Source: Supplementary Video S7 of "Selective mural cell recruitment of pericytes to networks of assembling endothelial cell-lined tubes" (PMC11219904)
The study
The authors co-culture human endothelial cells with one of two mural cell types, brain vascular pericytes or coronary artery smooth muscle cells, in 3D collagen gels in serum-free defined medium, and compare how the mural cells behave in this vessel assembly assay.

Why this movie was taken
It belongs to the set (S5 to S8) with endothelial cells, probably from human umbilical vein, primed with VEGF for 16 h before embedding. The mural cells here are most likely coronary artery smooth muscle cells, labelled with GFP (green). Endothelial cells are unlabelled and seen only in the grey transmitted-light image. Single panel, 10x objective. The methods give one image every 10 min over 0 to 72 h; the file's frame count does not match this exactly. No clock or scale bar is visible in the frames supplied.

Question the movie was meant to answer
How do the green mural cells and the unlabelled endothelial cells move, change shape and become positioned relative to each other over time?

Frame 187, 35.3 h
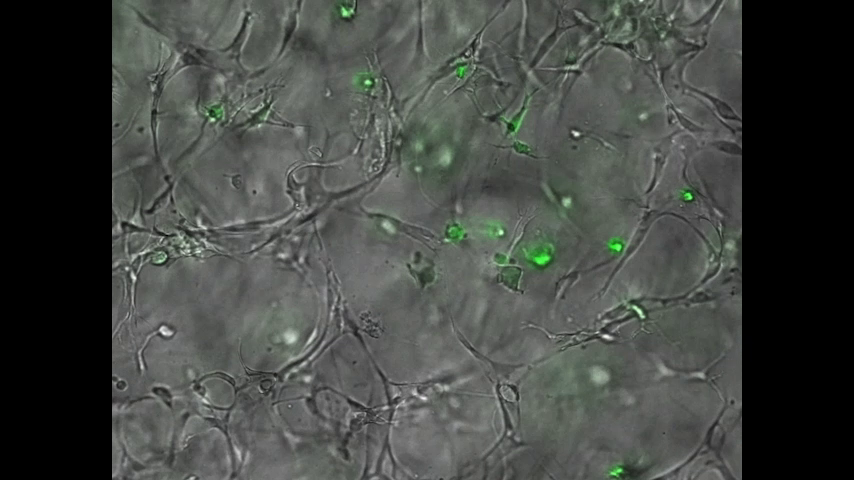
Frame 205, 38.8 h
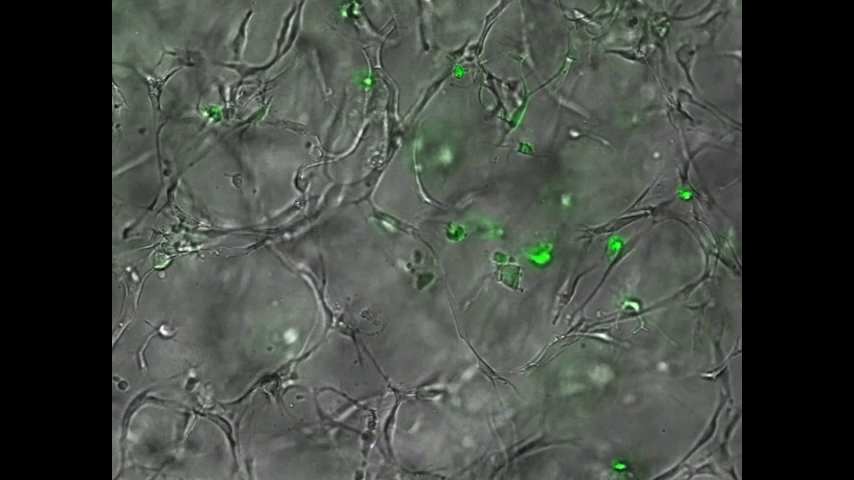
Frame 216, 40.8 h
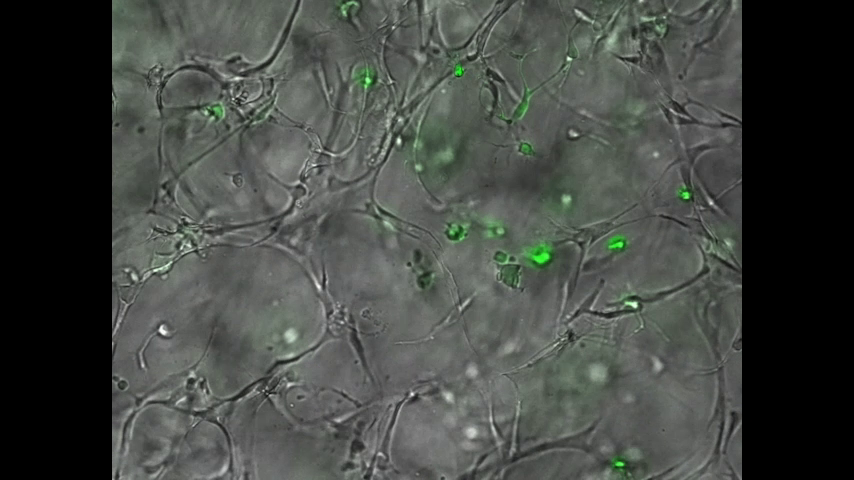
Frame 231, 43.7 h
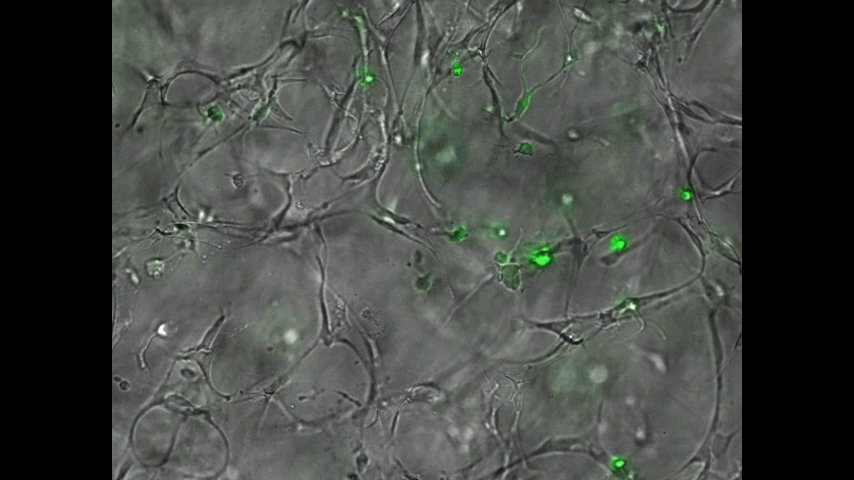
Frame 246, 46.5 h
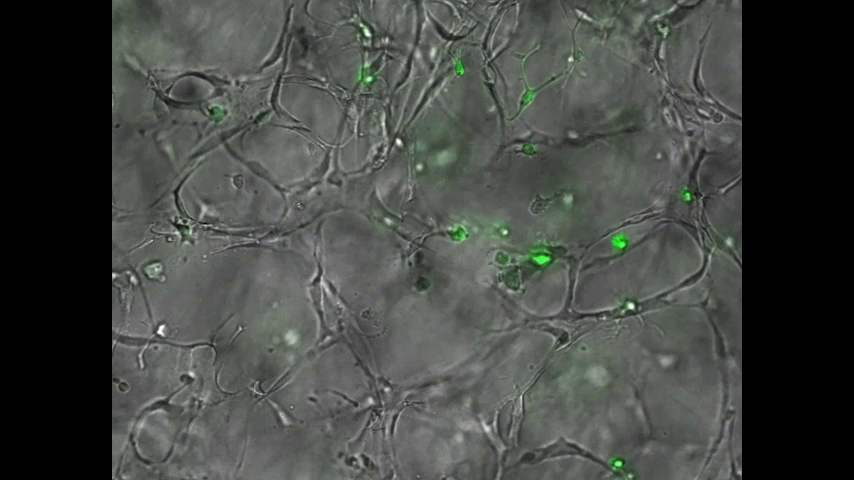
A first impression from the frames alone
A thin process takes the same track to the same stopping point about every 8 h, and a compact granular cell twice sits at or near that point afterwards. Seen: a straight thin process rises from the same base to nearly the same tip position at about 36.9 h, 45.2 h and 53.4-53.8 h, with a faint trace on the same line near 57.6-58.1 h. It is absent or very faint in most sampled frames between. A compact granular unlabelled cell lies at the tip position at 46.5 h, and one lies close to it again at 55.5 h. The notes suspected reuse of collagen tunnels but had no visible case. Known: MT1-MMP-dependent tunnels in this kind of assay can guide later cells. Inference: a retained tunnel or aligned fibre gives the gel a memory, and its end sets where the cell stops. Alternatives: one process drifting in and out of focus, repeated extension by the dim GFP cell itself, or attraction to the out-of-focus GFP cell. Three visits do not establish a rhythm.

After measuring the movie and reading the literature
Cells in gel reuse a path already travelled
At one place in a gel where blood vessel cells are assembling tubes, an unlabelled cell reached out along a narrow line, withdrew, and hours later cells travelled up the same line twice; why they chose it again was not tested.

The cause of what follows is untested: collagen was not imaged, no MT1-MMP-inhibited movie exists, and the cells are unlabelled. What can be seen is one site, in one movie, where the same narrow line is occupied three times.

An unlabelled cell, probably endothelial, comes in from the lower left, passes a nearly immobile green smooth muscle cell, and pushes a process up and right until about frame 199 before withdrawing it. A cell is then seen backing down the lower-left arm and returning; it is probably the same cell, though it crosses another process on the way. From frame 229 the upper arm is entered again, and this time the whole body crosses, rounds into the granular form the first reader noted, spreads and moves on. With that cell still in view, a new process grows from the same base at frame 272, a second body passes up it and meets the first. So 2 of 3 visits are crossings by whole bodies.

The visits agree within about 3 px on average and 4 degrees, but distally they scatter up to 5 px. The line is nearly empty in the first gap; in the second, a vessel hides its base. A wider search window gave discordant values by picking up neighbours. Two parallel lines show no such advances, and drift is small.

Three parts of the claim fail. Visits begin about 11 and 8 h apart, not on a rhythm. The late trace is a thread or stub. And 2 of 2 bodies go past the supposed stopping point.

Is it memory in the gel? Vacated places refill more often than untouched neighbours in this movie and four others (odds ratios 1.70 to 2.02). That fits memory, but swaying vessels and focus changes also raise it, and I had no no-memory control. Of three automatic candidates viewed in other movies, none was a clean revisit. A guide left by earlier passage is my favoured cause, about 55%, with an open tunnel about 30%; a pre-existing fibre, attraction or chance remain real rivals.

The source paper uses these videos to compare mural cell recruitment. Keyword reading and Figures 4, 5 and 8 show nothing on path reuse. The idea itself is established: endothelial cells cut matrix-free guidance tunnels and can later move without MT1-MMP. What is left as new is a single live example, with its mechanism open. Labelled endothelial cells, collagen reflectance and MT1-MMP inhibition after the first passage would decide.

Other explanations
1. Pre-existing fibre or gel weakness, or attraction to the out-of-focus GFP spot, each visit independent: about 25%. For: direction is roughly toward the spot, visit 2 branches touch its projected position. Against: bodies go past the spot; attraction alone need not repeat a narrow line. Fibre cannot be tested.
2. Chance re-use in a crowded field: about 12%. For: 1 clean site only, in a movie with 46 automatic multi-bout candidates. Against: narrow match, three times.
3. Repeated extension by the dim GFP cell: about 4%. Bodies detach and leave while it stays; depth unseen.
4. One process drifting in and out of focus: about 4%. Growth is tip-led and bodies translocate.
5. Thread or direct contact from the first cell (10%, counted inside the favoured class): a thread is seen after visit 3; none is visible just before f272, but a very thin one would be missed.

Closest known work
Nearest opened: PMC9441561 (opened by keyword), a review stating that endothelial cells make matrix-free vascular guidance tunnels by MT1-MMP and can afterwards migrate and remodel without MT1-MMP, citing Stratman 2009 (not opened). Same: 3D endothelial assay and the expected use of made paths. Differs: passages read give no single line that is left, re-entered and followed. Left as new: one live example of three occupations, without proof of a tunnel.
Openings only, not opened: PMC8956187 (single cells make self-reinforcing contact guidance by fibre remodelling); PMC9110550 and PMC10729874 (cancer cells in prepared collagen channels); PMC6863948 (cornea in vivo: regrowth favours new sprouts over abandoned vessels), which points the other way at vessel scale.

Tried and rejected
Centreline with a +/-22 px window gave discordant offsets by locking onto the bright GFP cell and vessels; narrowed to +/-10 px after seeing this, so the narrow result is a post hoc choice, checked by eye in the overlay. Tip-length trace has maxima affected by fixed objects; not used for stopping position. First occupancy mask too permissive, 37-51% of pixels; stricter thresholds 20-25%. Bout detector: finds this site's SW arm as its largest hit in the main movie, (463,299), length 97 px, a positive control; the NE arm is not separately listed among its top 12. In other movies 0 of 3 viewed hits are clean: swaying vessels, branching, or processes at different angles. Rejected: fixed rhythm, fourth visit at 57-58 h, tunnel end as stopping point.

